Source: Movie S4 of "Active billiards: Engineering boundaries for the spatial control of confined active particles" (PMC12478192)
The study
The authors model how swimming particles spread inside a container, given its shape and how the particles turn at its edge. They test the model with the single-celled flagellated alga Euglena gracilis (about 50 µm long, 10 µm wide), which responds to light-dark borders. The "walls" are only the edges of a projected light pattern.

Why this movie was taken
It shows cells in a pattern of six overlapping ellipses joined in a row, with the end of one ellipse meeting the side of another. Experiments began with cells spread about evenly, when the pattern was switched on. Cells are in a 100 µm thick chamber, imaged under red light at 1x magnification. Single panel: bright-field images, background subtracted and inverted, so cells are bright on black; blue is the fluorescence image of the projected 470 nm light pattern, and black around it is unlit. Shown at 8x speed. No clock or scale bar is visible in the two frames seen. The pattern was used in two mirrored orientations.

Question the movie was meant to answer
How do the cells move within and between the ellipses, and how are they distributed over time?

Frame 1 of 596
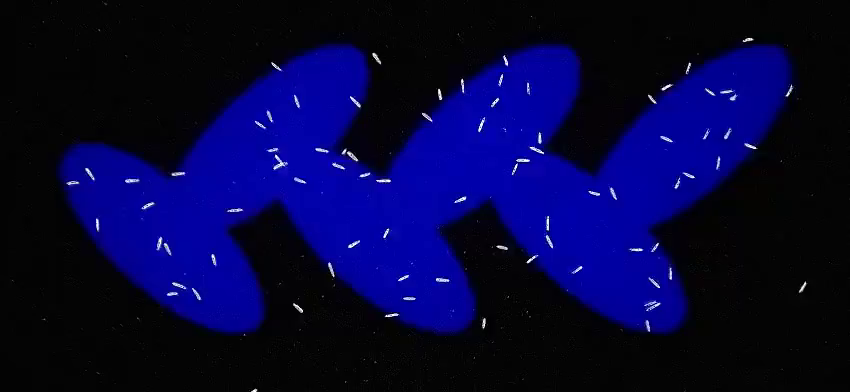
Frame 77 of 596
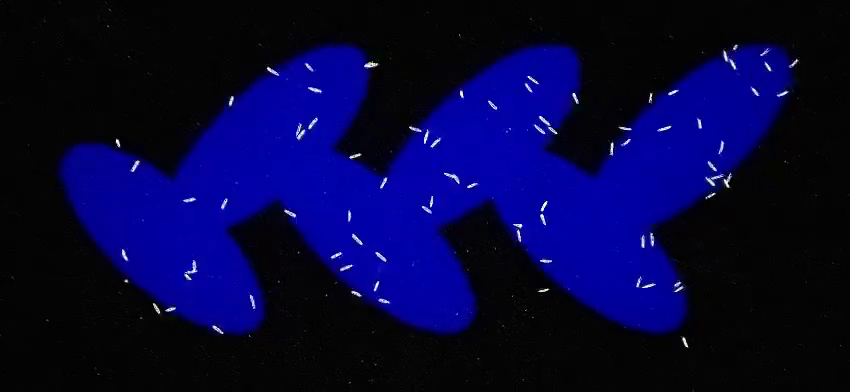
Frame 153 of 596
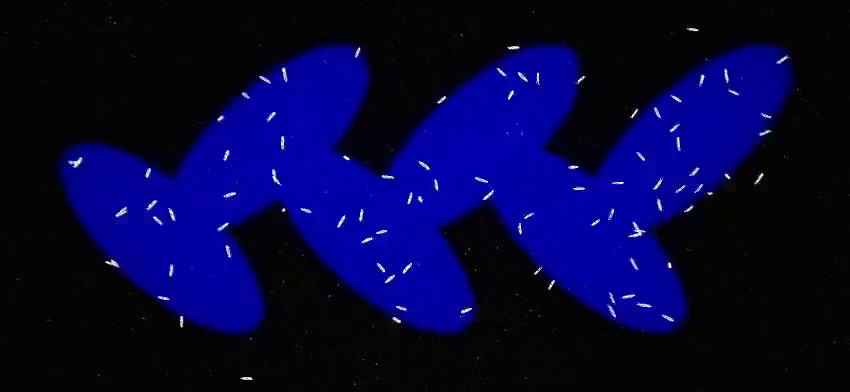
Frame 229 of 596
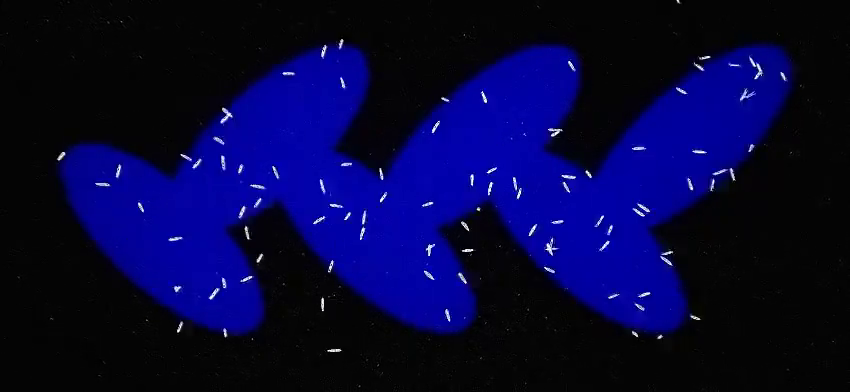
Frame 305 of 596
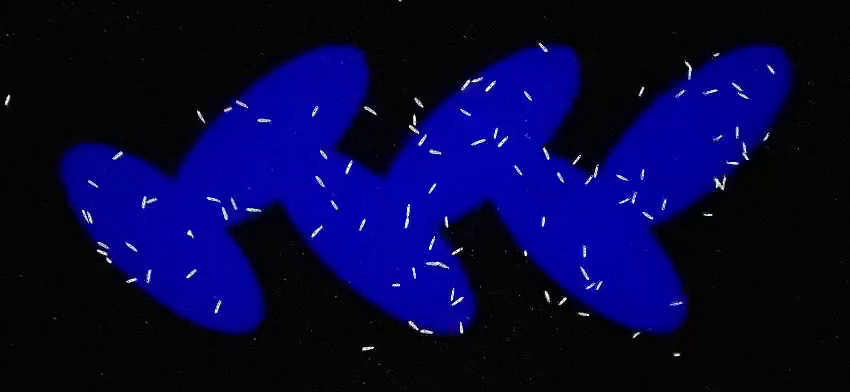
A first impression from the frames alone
Cells accumulate at the far end although passage is two-way and nearly balanced. Seen: the last pair rises in steps from about 29 to just over 50 cells while the first pair stays in the 20s. Traced passages are about 650 forward and 580 back, and net forward at every opening. That difference of 70 is only about twice simple counting noise, and one cell can be counted at several openings. Inference: the better signature is per-cell exit rate. By the end the last pair holds about twice as many cells as the first pair without returning proportionally more, so a cell probably meets the side opening (forward) more easily than the end opening (backward). One run cannot exclude chance or starting distribution.

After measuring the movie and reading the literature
Cells collect at one end, as designed
In one movie, swimming algae collect at one end of a chain of lit ellipses although they cross every opening both ways, because at four of the five openings a resident cell leaves forward more often than back; the paper designed the pattern for this and reports it.

Two limits come first: only one chain movie exists here, and the mirrored pattern cannot be tested in pixels. Also, one of the five openings goes against the proposed rule.

Euglena confined by a light edge turn back at the border. Here six lit ellipses are joined so that the side of each opens into the end of the next. The first reader saw cells gather in the last pair although traffic was two-way, and proposed that a resident cell leaves forward more readily than back.

The observation holds. The last pair rises from about 32 to 55 cells while the first pair stays in the 20s. I counted 640-731 forward and 573-651 backward crossings depending on settings, net forward at five of five openings, though only one excludes zero alone. A correction: cells in view rise from 83 to 133, so part of the increase is recruitment, and the last pair's share peaks at 0.48 and ends at 0.43. Arrivals do not make the gradient: net entry from the dark into the last pair is about zero, and crossings at opening four match its gain.

Forward over backward exit rate per resident cell averages 1.28 (1.16-1.43) and exceeds one at four of five openings; the first gives 0.92. It holds in both halves and without slow cells. Near balance this ratio partly repeats the occupancy ratio, so I tested cause by simulation in the same outline, with the movie's start, number and arrivals. None of 120 runs with the neutral cosine turning law reached the observed mean ratio, against 45 with this movie's angles and 23 with the paper's own fitted law. So the geometry and turning rule suffice, and chance is unlikely. That they are the cause is inference. My angle method leans towards the perpendicular: incoming angles used as a control gave a weak effect, 1.08. Angles from S2 and S3 were inconclusive. The low first opening was rare in the model, 1 and 2 of 120 runs.

The other shapes show no left-right trend. Light level and speed show no matching gradient.

The source paper reports this. It designed the chain as a ratchet, defines forward and backward rates, predicts 1.45, fits 1.3, and states that net flux vanishes at steady state. Fig. 6 plots it, with mirrored orientations merged. The nearest other paper I opened, PMC9117307, rectifies bacteria by light feedback rather than static shape. What is left is minor: crossing counts by direction, the growing total, and a flat first opening that one run cannot establish. The finding is real, supported and already published.

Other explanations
1. Chance or starting distribution. For: one run; frames 1-20 already rise 1.065 per stage; quarter-by-quarter ratios mostly include one. Against: 0 of 200 and 0 of 120 neutral runs with the same start and arrivals. About 3%.
2. Arrivals from the dark feed the far end. For: about 50 more cells. Also, tracks present at the start did not keep a rightward excess in their positions (0.33 in the last pair, frames 100-300), though survival and broken tracks confound this. Against: net entry by ellipse is +11, +8, +10, +23, -4, +3, and start tracks still show exit ratio 1.25 [1.02-1.53]. About 2%.
3. Fixed left-right light or phototactic bias. For: single orientation here, no mirrored movie. Against: blue level 154 at one end and 152 at the other; the paper merged mirrored orientations. About 3%.
4. Slow or stuck cells at the far end. For: up to 10% slow in ellipse 6. Against: speeds 11.2-11.8 px/frame throughout, slow fraction without a clear trend, ratio unchanged without slow cells. About 1%.
5. Tracking error. For: 102 track births in ellipse 6 against about 20 in ellipse 1, so crowding breaks tracks. Against: births and deaths balance within 2 per ellipse; occupancy needs no tracking. About 1%.

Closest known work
PMC12478192 (source, opened): same experiment, result and mechanism. It fits rates to occupancy; I counted crossings. Nothing substantial is left as new.
PMC9117307 (passages opened): rectifies and accumulates photokinetic bacteria by light; differs because a dynamic feedback loop changes speed, rather than a static shape and border turning.
PMC12423643 (search result only, not opened): microbes at solid surfaces, mentions rectification by microstructures.
PMC6547659 (search result only, not opened): residence time of bacteria in complex structures is invariant; a contrast.
PMC5199022 (search result only, not opened): Euglena flux in a light gradient; bears on the light-bias rival.

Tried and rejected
First linker (14 px) broke tracks, median 18 frames; replaced by orientation-aided linking. Positions of cells present at start versus later are confounded by broken tracks; exit rates by the same split agree with each other. Angle measurement in S2 and S3 was inconclusive. Light level, speed, slow cells and dark arrivals did not explain the gradient.

